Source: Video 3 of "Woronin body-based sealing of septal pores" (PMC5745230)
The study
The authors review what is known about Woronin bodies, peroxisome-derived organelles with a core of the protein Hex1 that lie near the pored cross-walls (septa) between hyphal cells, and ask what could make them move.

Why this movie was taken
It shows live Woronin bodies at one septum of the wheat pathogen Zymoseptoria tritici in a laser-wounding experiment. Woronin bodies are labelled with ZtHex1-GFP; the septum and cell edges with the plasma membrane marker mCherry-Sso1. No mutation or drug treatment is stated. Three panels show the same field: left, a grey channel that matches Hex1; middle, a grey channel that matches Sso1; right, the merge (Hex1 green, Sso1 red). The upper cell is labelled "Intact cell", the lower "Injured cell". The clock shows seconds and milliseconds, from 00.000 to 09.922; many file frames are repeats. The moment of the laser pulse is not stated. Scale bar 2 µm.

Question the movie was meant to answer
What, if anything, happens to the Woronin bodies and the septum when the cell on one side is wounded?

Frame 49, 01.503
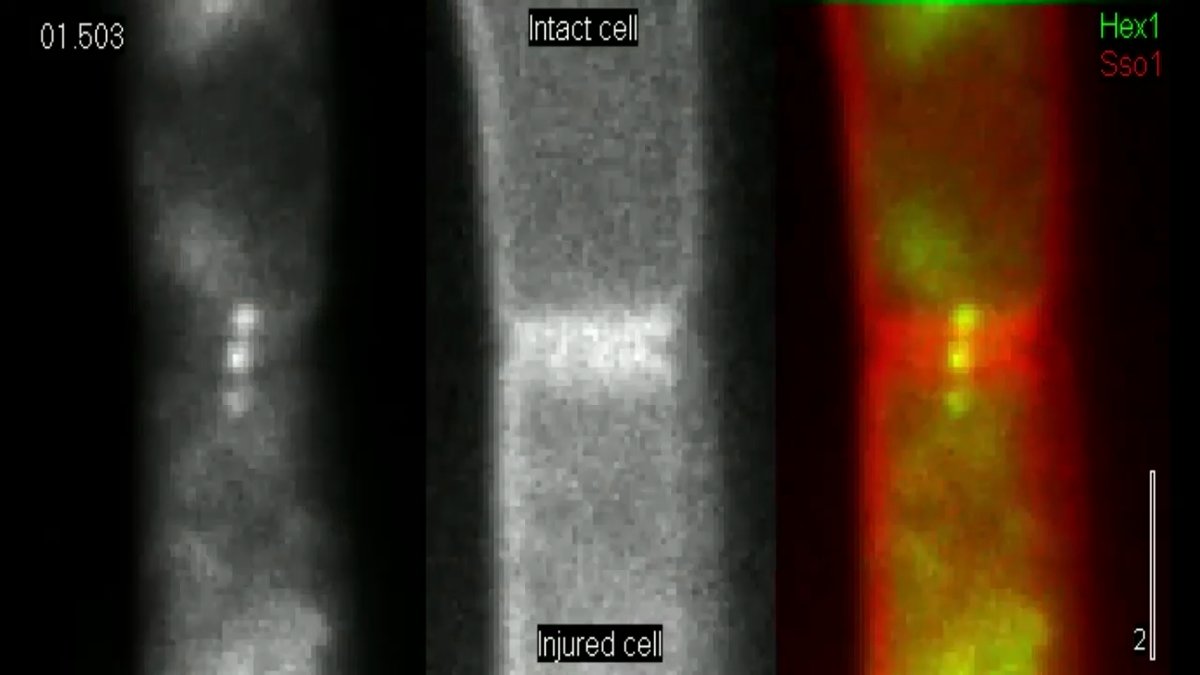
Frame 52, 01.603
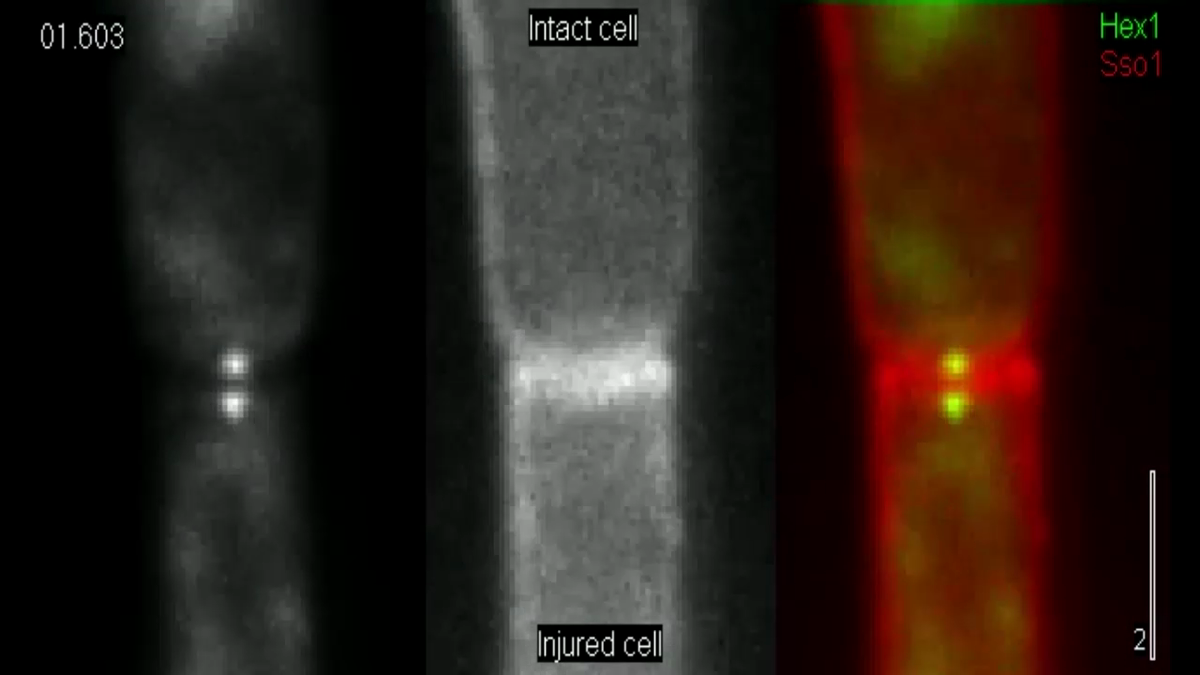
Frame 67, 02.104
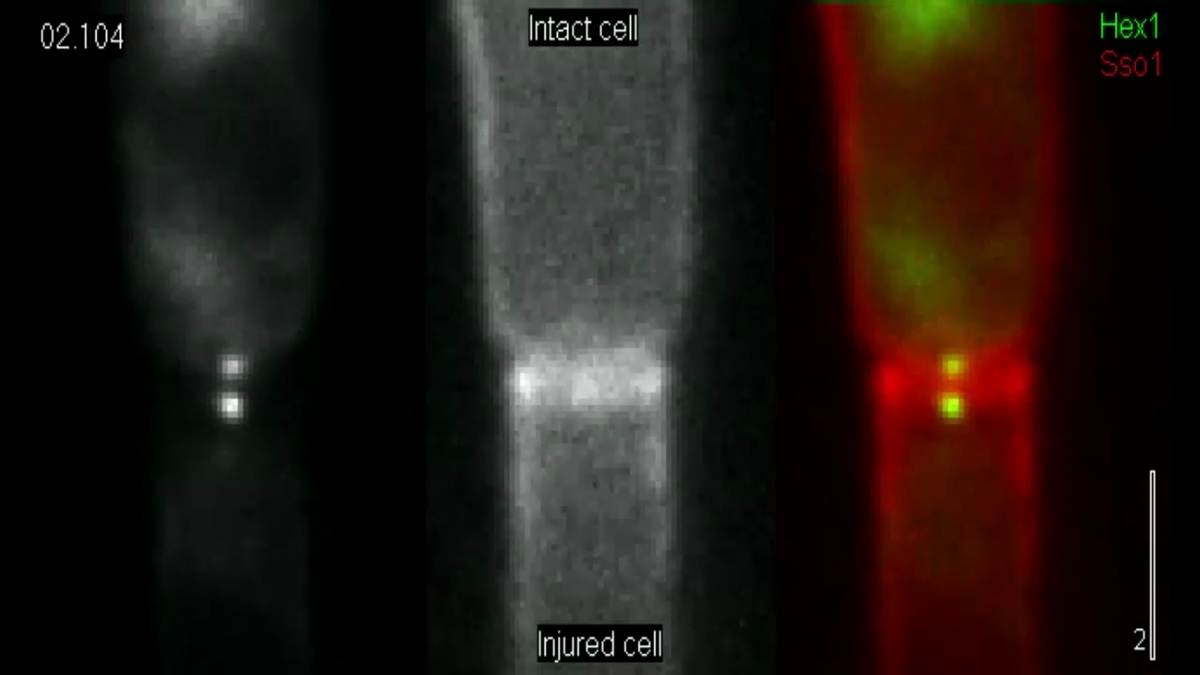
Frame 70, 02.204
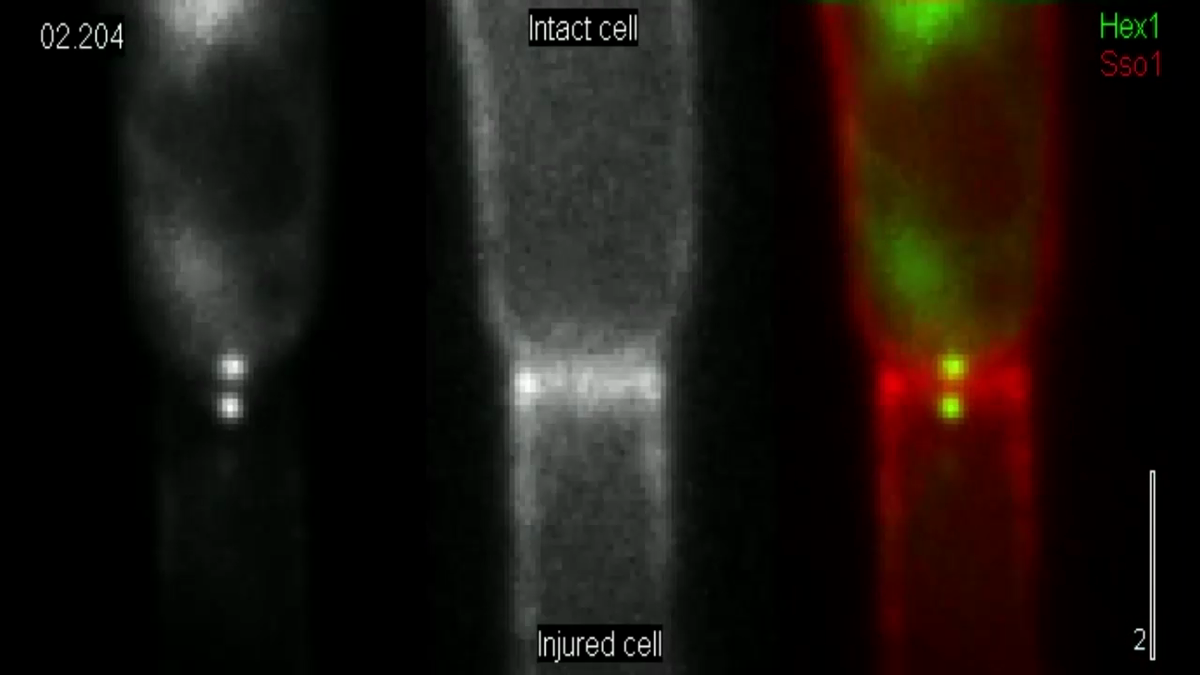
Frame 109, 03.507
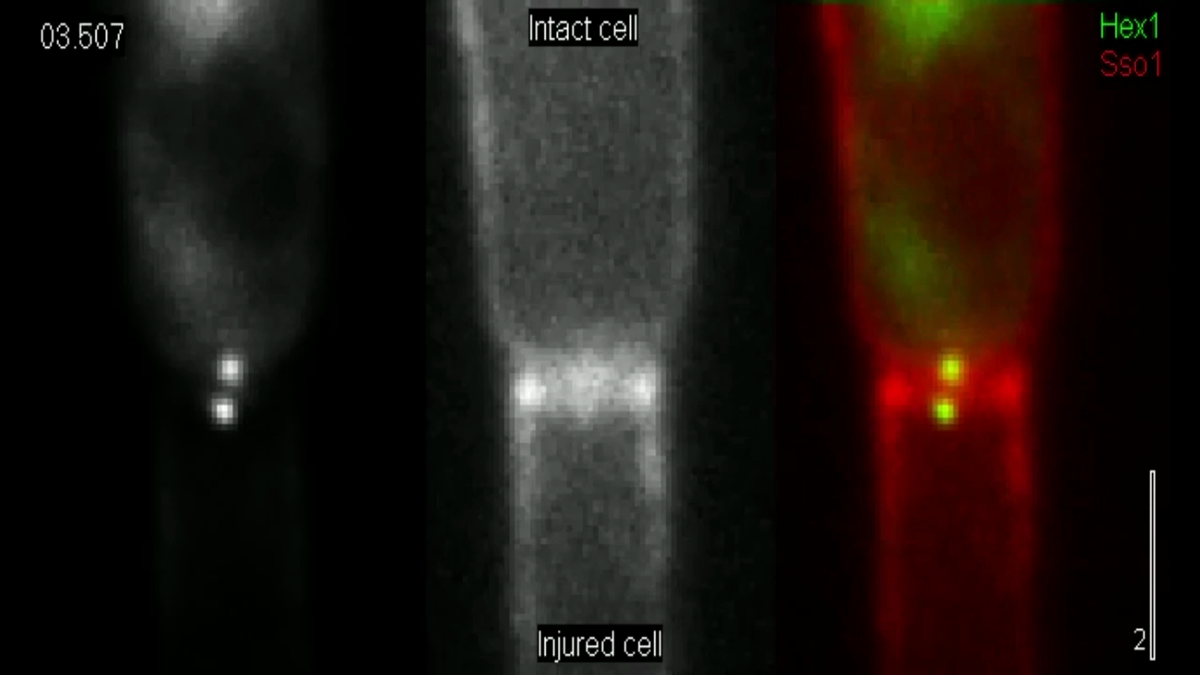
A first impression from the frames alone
The injured-side Woronin body is not swept away by the outflow and seems to spring back. Seen: while the injured cell's Hex1 haze clears and a dark oval slides away from the septum, the injured-side spot stays at the cross-wall. Spacing is about 0.43 µm at 01.603, 0.47 µm at 01.804 and 0.42 µm at 02.104, and the spot persists in a nearly Hex1-free cell to the end. Established: tethers of the Lah type hold Woronin bodies in some ascomycetes. Inference: the hold survives loss of the soluble cytoplasm, so it is probably anchored to the septum or its membrane, and it may be elastic. The excursion is only about 0.05 µm, so retention is much more certain than recoil.

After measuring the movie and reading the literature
Pore-plug organelles stay put in emptied cell
In the one laser-wounded fungal septum filmed here, the plug organelles on the burst side stay at the cross-wall while the cell contents drain away, as the authors' own caption says; a brief shift and return of under one camera pixel cannot be told apart from flexing of the wall.

What cannot be shown comes first. This is one septum and one wound, with no tether labelled or removed, so neither the cause of retention nor elasticity is tested, and my check against septal flexing did not clear the recoil.

Fungal hyphae plug their septal pores with Woronin bodies when a neighbouring cell bursts. The first reader noticed that the body on the burst side is not carried away and may spring back.

Retention is plain in 1 of 1 wound. After the septum jumps toward the injured cell, Hex1 haze below it falls from about 54 to 2 grey levels, while the lower spot stays bright beside the septum to the end. Haze in the intact cell persists. One adverse detail: a fainter Hex1 spot about half a micrometre downstream disappears by about 2.8 s, so some Hex1 material may be lost.

The recoil is weaker. Spacing runs 0.42, 0.45, 0.46, 0.45, 0.43, 0.41 µm in half a second, matching the first reader. The lower spot moves about 50 nm out and 36 nm back while the upper one drifts only down. Bright haze biases a two-Gaussian fit by up to 24 nm, but peak-based estimators little; after correction a 44 nm change remains, more than any equally long later change (25 nm). Yet this is under one camera pixel (about 55 nm). The septal plate is also widest at the spacing peak (64.5 px against 55.9 before and 57.3 after; r = 0.56 in the first 14 images), which is the refuting sign the reader named. The lower spot does shift about 4 px against the plate's lower edge, but that edge jitters by about 2.4 px. Spacing never returns to its pre-wound 0.32 µm and later creeps to about 0.44 µm. "Springs back" is not established.

The best explanation of retention is an anchor to the septum, probably a Lah-type tether; the small shift may be septal flexing, tether give, or both.

The main claim is in the source. The caption of this video states that Woronin bodies in the ruptured cell remain associated, and the text attributes positioning to Lah. The nearest opened paper, PMC5656841, found that most injured-side bodies stay, 5.2% of experiments wash them out, some "move slightly away", and its Movie S7 names a "flexible linker". Work on Aspergillus Lah and Spa10 supplies candidate anchors. What is left is a sub-pixel time course of one ambiguous event.

All three figure files were viewed; there are no supplements. The other two movies are computer models, so repetition is untestable.

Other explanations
1. Septal flexing, rotation or defocus changes projected spacing (about 0.45 for the shift). For: plate widest at the spacing peak, r = 0.56; septum moves about 0.59 µm in total and spacing stays permanently larger; the lateral offset of the two spots changes from -6.5 to +0.7 px later. Against: the upper spot and the lower plate edge do not reverse with the lower spot, and later spacing and width are uncorrelated, but edge noise is about 2.4 px.
2. Haze or unresolved bodies shift the centroid (about 0.2). For: two-Gaussian bias up to 2.3 px, each spot is several unresolved bodies, faint downstream spot. Against: peak-based estimators keep about 4 px after correction.
3. No anchor, just no flow at the dead end (about 0.07 for retention). For: the pore is reported sealed. Against: cytoplasm right next to the spot is cleared.
4. Anchored by membrane adhesion or residual gel rather than Lah (about 0.2): not excluded here.

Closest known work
PMC5656841 (opened in passages): same fungus, same laser-wounding assay. Injured-side bodies "remain stationary or move slightly away from the septum, whereas the cytoplasm bleeds out"; most stay, washed out in 5.2% of experiments (58 ruptures in the text, 48 in the legend); Movie S7: "remain associated with the septum via a flexible linker". It cites optical trapping in Nectria (Berns 1992) that found "elastic" tethering; Berns not opened. Its Movie S6 caption closely resembles this movie; identity not checked. Left as new: only the sub-pixel time course of one event, with ambiguous cause.
PMC5345055 (opened in passages): A. fumigatus Lah binds the pore rim; bodies stay 9.0 min on average without Spa10 versus the whole hour in wild type. Not a wound-recoil measurement.
PMC2690989 (abstract only): Leashin tether in Neurospora.

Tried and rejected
Repeated file frames as the source of motion: rejected. Haze bias as the full cause: rejected by simulation with three estimators, though it removes about a third of the two-Gaussian effect. Using septal plate edges to rule out flexing: did not succeed, the plate widens at the peak and its edges are too noisy. Recoil to the resting position: rejected, spacing never returns to the pre-wound value. Three spots in frame 50 as a real third body: not used, more likely septum motion in one exposure or blended frames (inference). Counting lost bodies by intensity: not attempted, because spots clip and display brightness jumps at frame 37. Replication in other movies: impossible.

